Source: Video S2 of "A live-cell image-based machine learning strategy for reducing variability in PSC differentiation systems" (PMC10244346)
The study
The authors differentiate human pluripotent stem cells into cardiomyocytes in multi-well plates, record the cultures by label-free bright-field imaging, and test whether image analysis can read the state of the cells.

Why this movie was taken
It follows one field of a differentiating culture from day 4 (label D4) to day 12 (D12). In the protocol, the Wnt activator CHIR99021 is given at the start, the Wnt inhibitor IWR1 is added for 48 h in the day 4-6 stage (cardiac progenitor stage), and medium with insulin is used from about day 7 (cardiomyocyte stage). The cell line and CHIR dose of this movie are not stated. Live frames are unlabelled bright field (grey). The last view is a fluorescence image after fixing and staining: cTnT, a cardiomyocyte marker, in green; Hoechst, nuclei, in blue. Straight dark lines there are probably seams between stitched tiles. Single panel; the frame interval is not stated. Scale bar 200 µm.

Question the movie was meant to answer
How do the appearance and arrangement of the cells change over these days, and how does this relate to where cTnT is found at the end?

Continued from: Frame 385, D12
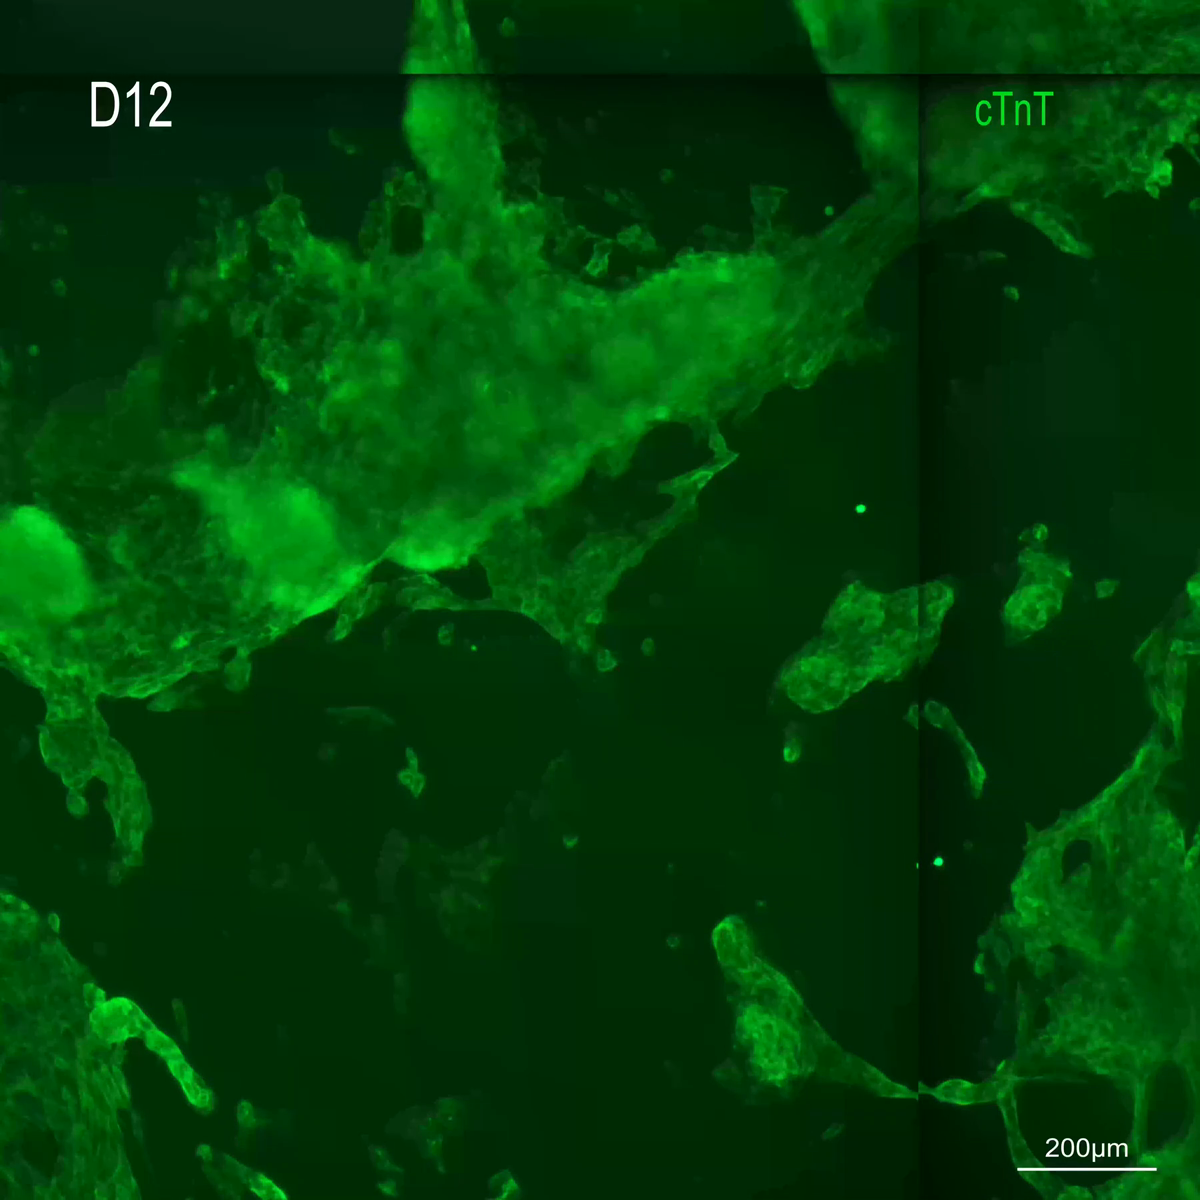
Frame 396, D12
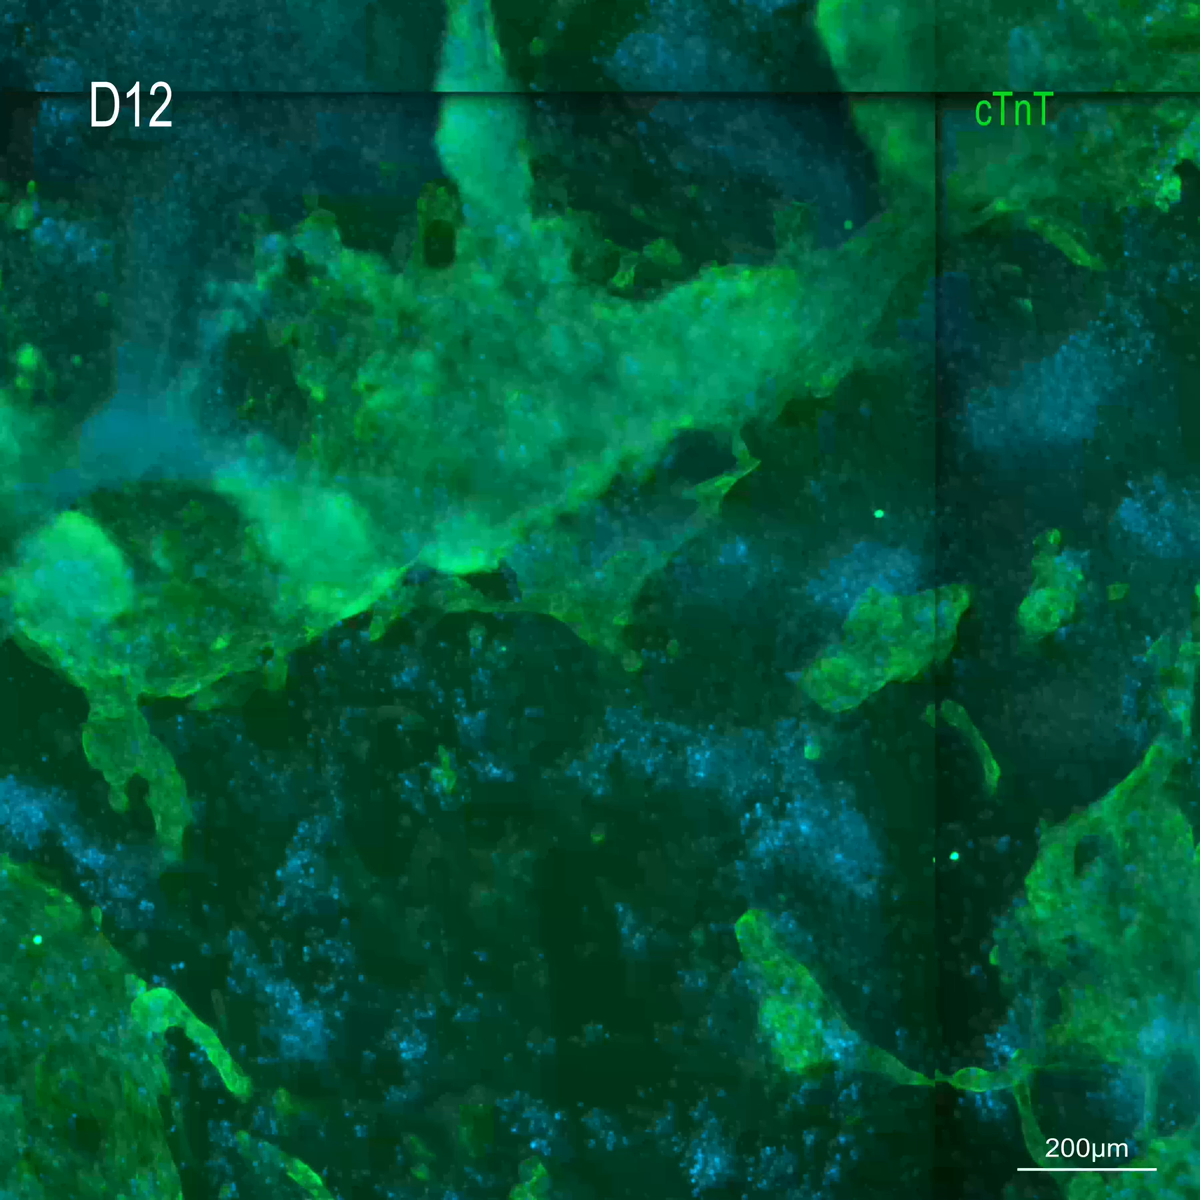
The added Hoechst signal reveals DNA-containing material across much of the cTnT-negative ground, so the cardiomyocytes share the dish with other cells or their remains. The cells are fixed, and the slight shift of the whole pattern is an image offset, not tissue movement. Hoechst also overlaps the lobes, dome and cord, as expected of densely packed nuclei within cTnT-positive tissue.

Around the mound's position above the lobes, strong, blurred Hoechst, about as bright as in the lobes, fills the mound's triangular shape and coincides with weak cTnT. This favours thick, retained tissue of mostly non-cardiomyocyte cells over loss of the mound, though poor antibody penetration remains possible.

Elsewhere, small Hoechst-positive dots cluster below the main tissue and beside the islands. Once the offset is allowed for, these clusters lie where the debris clumps and band stood in the last live view. The clumps therefore carried DNA and mostly stayed put through fixing and staining, so by day 12 they were settled or stuck, not freely floating. Most are probably dead cells that kept their DNA, but living, cTnT-negative cells may be among them; Hoechst stains both, and the blur prevents counting a cardiomyocyte fraction.

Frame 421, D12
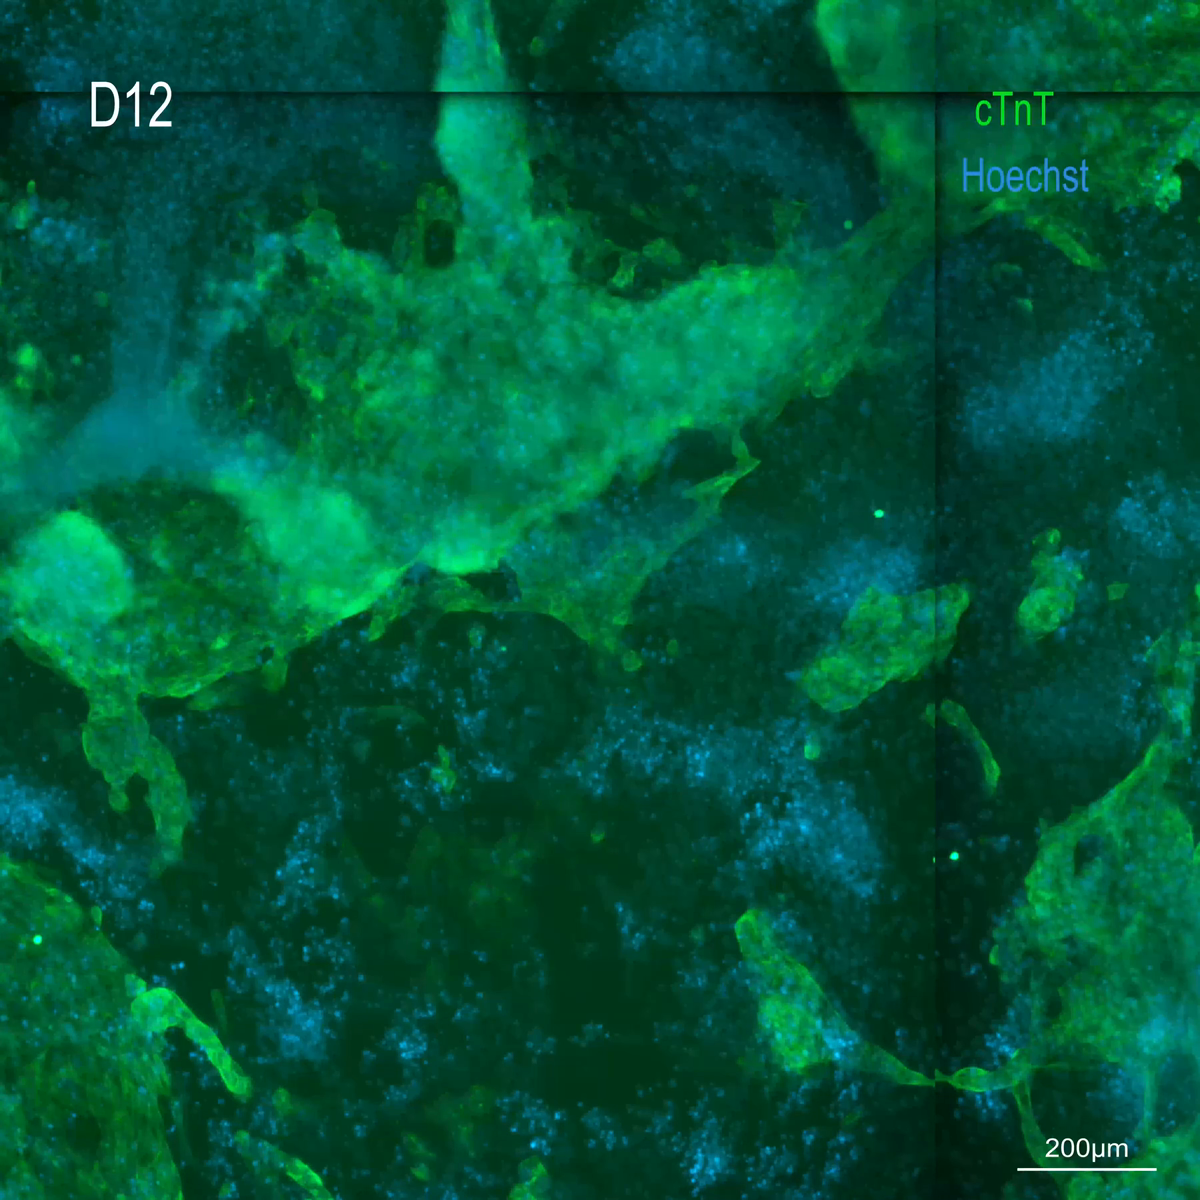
The cells are fixed, so nothing changes biologically: cTnT and Hoechst keep the same pattern throughout, and the slightly crisper texture is compression.

The held pattern adds one link to the live record. Between the two lobes, where the left-margin patch once lay smooth, the floor carries thin, patchy cTnT. This fits the day 10 reading that spreading cells covered it, and suggests that some were cardiomyocytes or their progenitors, though tissue settling there during fixation could look similar.

Overall, the tissue that drew together from day 7 onward largely became cTnT-positive, so its arrangement carried information about fate. The match is imperfect: the compact mound is rich in Hoechst but weak in cTnT, while some thin, spread islands are strongly positive. Tension and cohesion probably shaped muscle and non-muscle cells alike. One field cannot show how early the outcome could be predicted. Live views more than an hour apart cannot record beating, and striations are not resolved, so cTnT marks cardiomyocyte identity rather than function.

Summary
Human pluripotent stem cells were steered toward heart muscle by raising Wnt signalling with CHIR99021, then lowering it with IWR1. In this protocol, that sequence makes mesoderm, cardiac progenitors and then cardiomyocytes. At day 4 the culture was crowded above and sparse below, with many loose, probably dead or dying bodies. These clumped, were scattered abruptly at the switches to days 6 and 7, and were partly scattered at day 10. The whole field jumped each time, so medium changes are the likely cause.

From days 6 to 7 the attached sheet opened and closed smooth patches. From late day 7 to day 9 it gathered into a mound, a network and a translucent dome, perhaps thick tissue or a fluid-filled cavity, and a new opening widened below the mound until strands across it gave way. During days 10 to 12 it condensed into lobes, a wedge and a cord, probably through actomyosin tension and cell-cell adhesion. After fixation at day 12, cTnT marked most of this tissue and several thin islands. The mound was Hoechst-rich but weak in cTnT, and Hoechst patches lay where the debris clumps had been.

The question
Partly answered. The day 4 frame shows small, crowded cells and loose bodies with no recognisable muscle-like tissue. By day 7 the sheet has distinct patches, by day 10 a dome and network, and by day 12 compact, coarse-textured bodies. Allowing for an offset of about 0.13 mm, the stained frame places cTnT in the lobes, dome, wedge, cord and top-right mass, so late arrangement relates well to cardiomyocyte location. The match is imperfect: the dark mound is weak in cTnT, while some flat cells and islands are positive. Debris and focus hide early detail, and live views more than an hour apart cannot show beating. One field with only an endpoint stain cannot show when fate was set or how early it is predictable; in other work, models trained on phase-contrast images predicted day 12 cardiomyocyte purity from as early as day 1 [PMC13270429].

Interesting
1. The mound condensed beside cTnT-positive lobes, moved toward them on days 10 and 11, but stained weakly for cTnT although its Hoechst matched the lobes. It may hold non-cardiomyocyte cells that help pull the sheet; I am moderately confident about identity, since antibody may penetrate poorly, and unsure about pulling. Sectioning and staining for cTnT, vimentin and endoderm markers would test identity; laser cuts at its edge would test tension.

2. The dome's translucent centre grew until early day 10 and then shrank, while translucent centres appeared in the lobes and later filled with granular tissue. Cavities may form and drain as cells pack; confidence is low, because focus and thickening could look similar. Confocal stacks with a membrane dye, with and without ion-transport blockers, would test this.

3. Spread cTnT-positive islands lie away from the main tissue, some joined by strands. They could differentiate in place, split from a wider sheet or migrate there; cTnT location is clear, origin is not. Sparse lineage labelling with a live TNNT2 reporter would distinguish these.

